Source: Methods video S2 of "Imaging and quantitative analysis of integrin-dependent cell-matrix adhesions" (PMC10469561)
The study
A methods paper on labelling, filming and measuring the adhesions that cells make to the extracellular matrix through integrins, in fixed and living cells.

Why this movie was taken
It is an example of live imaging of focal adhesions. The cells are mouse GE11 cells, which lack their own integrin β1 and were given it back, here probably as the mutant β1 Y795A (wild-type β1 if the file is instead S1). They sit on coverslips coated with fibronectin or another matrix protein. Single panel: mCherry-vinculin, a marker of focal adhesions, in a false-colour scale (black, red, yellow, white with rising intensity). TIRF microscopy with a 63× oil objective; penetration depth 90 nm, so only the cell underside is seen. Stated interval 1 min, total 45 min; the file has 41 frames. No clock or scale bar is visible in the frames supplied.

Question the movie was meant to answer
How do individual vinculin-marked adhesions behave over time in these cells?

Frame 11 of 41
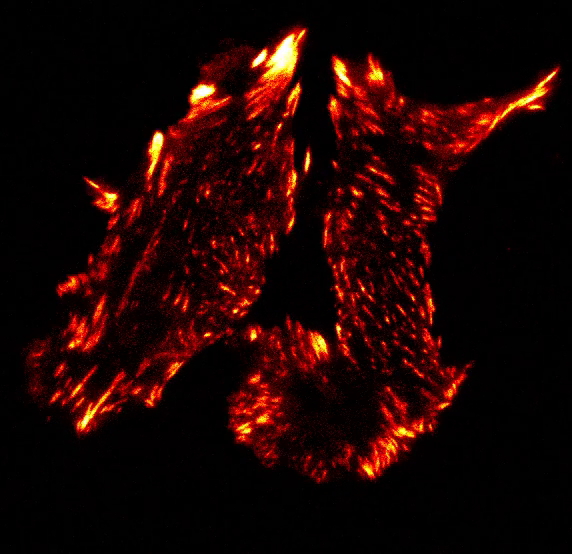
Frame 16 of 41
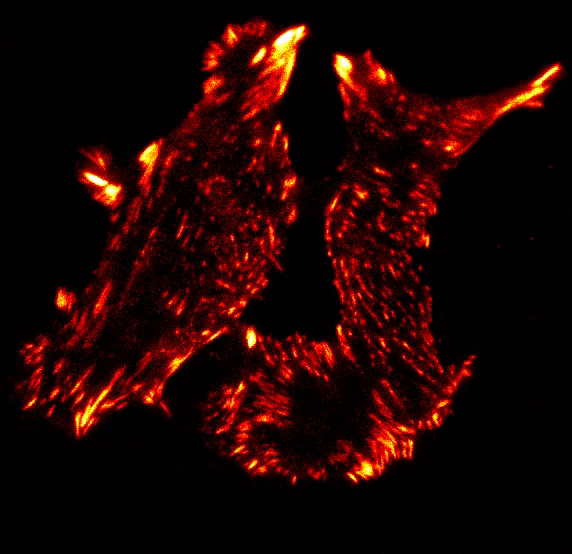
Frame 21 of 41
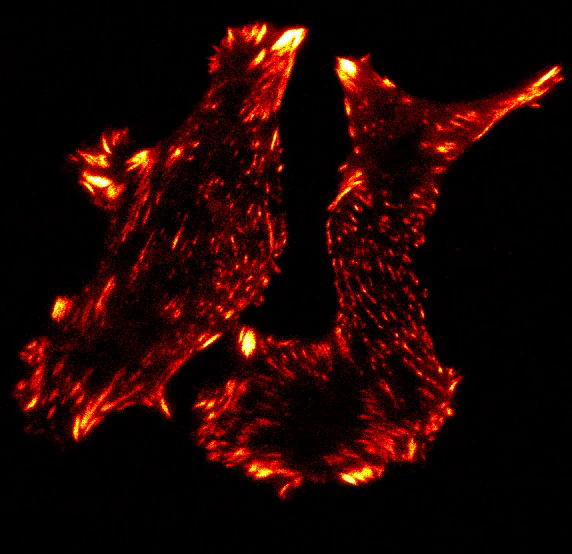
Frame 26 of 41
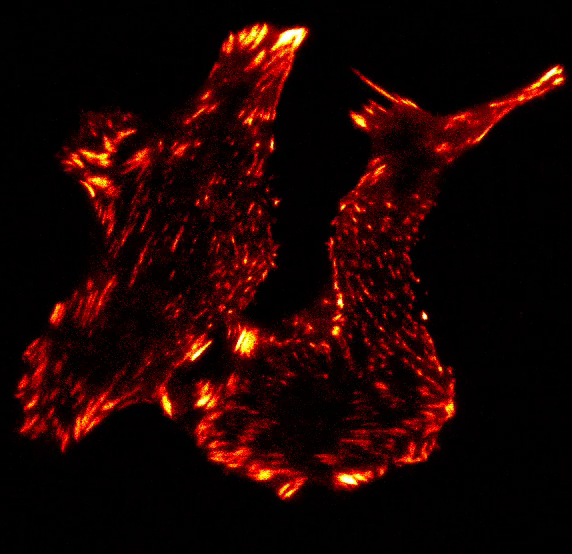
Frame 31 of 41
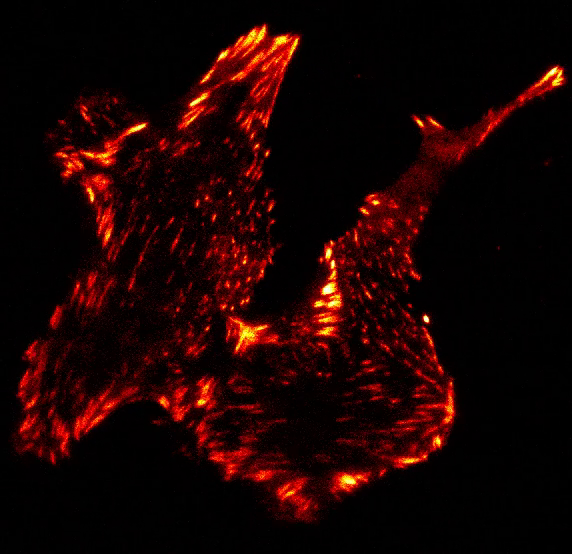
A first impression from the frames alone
Spike-like outlier adhesions precede and mark the sites of later protrusions or contact. Seen: three times, a narrow adhesion or spike stands outside the edge before that site becomes active. The left-flank spike (about frames 9-12) becomes the centre of a fan from about frame 14. A small spike beneath the lobe appears around frames 17-20, and the lobe's lowest diffuse front opens at that spot from about frame 28. Spikes on the left cell's cleft margin (from about frame 33) are where the strand attaches at frame 38. The notes treat these separately. Established knowledge: filopodial adhesions can seed lamellipodial adhesions in other cells. Inference: long-lived spike adhesions may act as pioneers that choose where the cell spreads, with a delay of minutes. Three hand-picked cases could be selection, and other spikes (higher on the left margin, frames 37-41) led to nothing within the movie.

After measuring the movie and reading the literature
Outlying adhesion spots sometimes precede local cell spreading
In 2 of 3 picked cases a small outlying adhesion was there minutes before the cell spread out beside it, but when all such spots are scored they mostly sit on edges already moving, and any extra spreading beyond that is small and changes with the detection threshold.

What could not be tested comes first. Whether an outlying adhesion causes spreading needs ablation and a membrane or actin channel; neither exists. Only its association with later spreading can be measured, in one field of two cells and part of one companion movie.

Two of the three picked cases hold as sequences. On the left flank an isolated vinculin spot is present from frame 1, stays put and dims. A thin streak then leaves the cell toward it, the spot brightens 1.7-2.5-fold from its low, lengthens and joins the cell, and a fan spreads beside it from frame 14. Beneath the lobe a new adhesion appears at frame 17 and grows strongly while the ground ahead stays at background until frame 28; the front then opens, slightly to one side. The third case fails: the cleft contact lands on a blunt corner facing the incoming cell, while a sharper spike above leads to nothing.

Scored by rule, spikes sit on edges already advancing about twice as fast as random ones. Beyond the tip, later spreading is compared with edges of equal recent advance. At threshold 25 and twelve frames, fill is 0.46 against 0.38, and 11 of 21 spikes beat their match (p 0.68); at threshold 32 it is 0.47 against 0.28, 17 of 25 (p 0.045). The lean is positive at all four thresholds, but only 3 of 12 comparisons reach p<0.05, uncorrected and not independent. On quiet edges it is suggestive (10 of 14 above match at threshold 32, p 0.049) and unresolved at lower thresholds, with four to nine spikes. The lobe case itself scores below its match. Playing the movie backward gives a similar lean, which suggests that spikes mark active edges in either direction of time.

The companion wild-type movie is mixed. Spots ahead of a neighbour's arm are reached within minutes, but only 10 of 28 spikes there beat matched sites (p 0.15), and an isolated streak persists for 91 frames with no fan.

The likeliest account is ordinary: early or filopodia-like adhesions on active margins, some overrun and matured. A small pioneering effect remains open. Filopodial identity is inferred, and membrane poor in vinculin may go unseen. The source paper uses this movie for adhesion turnover; Figure 5B shows the spot and fan without comment. Filopodial adhesions giving rise to focal adhesions as the edge advances are already described (PMC6345628; PMC4167701). Only the single detached, re-brightening spot is left as a possible lead.

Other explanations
(a) Pioneer adhesions help choose where the cell spreads: about 30%. FOR: cases 1 and 2; positive lean at all thresholds; quiet edges 10 of 14 above match at threshold 32. AGAINST: threshold-dependent, uncorrected p values; case 2 scores below its match; 10 of 28 in mmc1; clear failures in both movies. Neighbouring spikes share edges, so the true n is smaller. 
(b) Hand selection: contributes; 2 of 3 chosen cases hold, from about 30 emergent spikes. 
(c) Membrane already present but too poor in vinculin, or above the 90 nm field: cannot be excluded, about 40% as a contributor. 
(d) The case 1 spot is a left-behind adhesion or debris met by the cell: about 35% for that spot. FOR: no visible link at frames 1-3, fading. AGAINST: it lengthens and brightens later. The tip of a filopodium with its shaft out of the TIRF field: about 60%. 
(e) Drift, bleaching, saturation: rejected.

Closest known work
Nearest: PMC6345628 (opened), U2OS cells with MYO10: paxillin clusters in stable filopodia give rise to focal adhesions when the lamellipodium advances; it says filopodia stabilisation precedes adhesion maturation and directs migration. Same: early outlying adhesion, later front, mature adhesion. Differs: marker, cell type, filopodia shown. 
PMC4167701 (opened): filopodia shaft adhesions lengthen when overrun by an advancing lamellipodium and thicken when it pauses; vinculin is present in them; filopodial contact sites 'often direct the position' of later adhesions. 
PMC4589889 (opened): 'sticky fingers' proposed to guide migration. 
PMC5651867 (abstract only): vinculin and integrin gather before filopodia form. 
Seen only in reference lists: Johnson 2015, Schäfer 2009; Partridge 2006 and Nemethova 2008 tried and unavailable. 
Left as new: nothing firm; only the single fading, detached spot of case 1, with no visible link at first.

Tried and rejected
First segmentations counted interior dark patches as outside; replaced in a check. Coverage of the spike's own position set aside because thickening satisfies it; the beyond-tip measure replaced it. A time-reversed run showed no arrow of time: reversed 0.228 against matched 0.119 at threshold 25 (n=15, p 0.98) and 0.432 against 0.156 at threshold 15 (n=9, p 0.16), which speaks against a forward-specific effect; it stopped with an error before mmc1. A check gave no output and was rerun as a check. The automatic mmc1 list of a check counted the dim cell centre as outside; replaced by checks. My first draft said there was no excess over matched edges; a check shows a small threshold-dependent one, so that was narrowed.

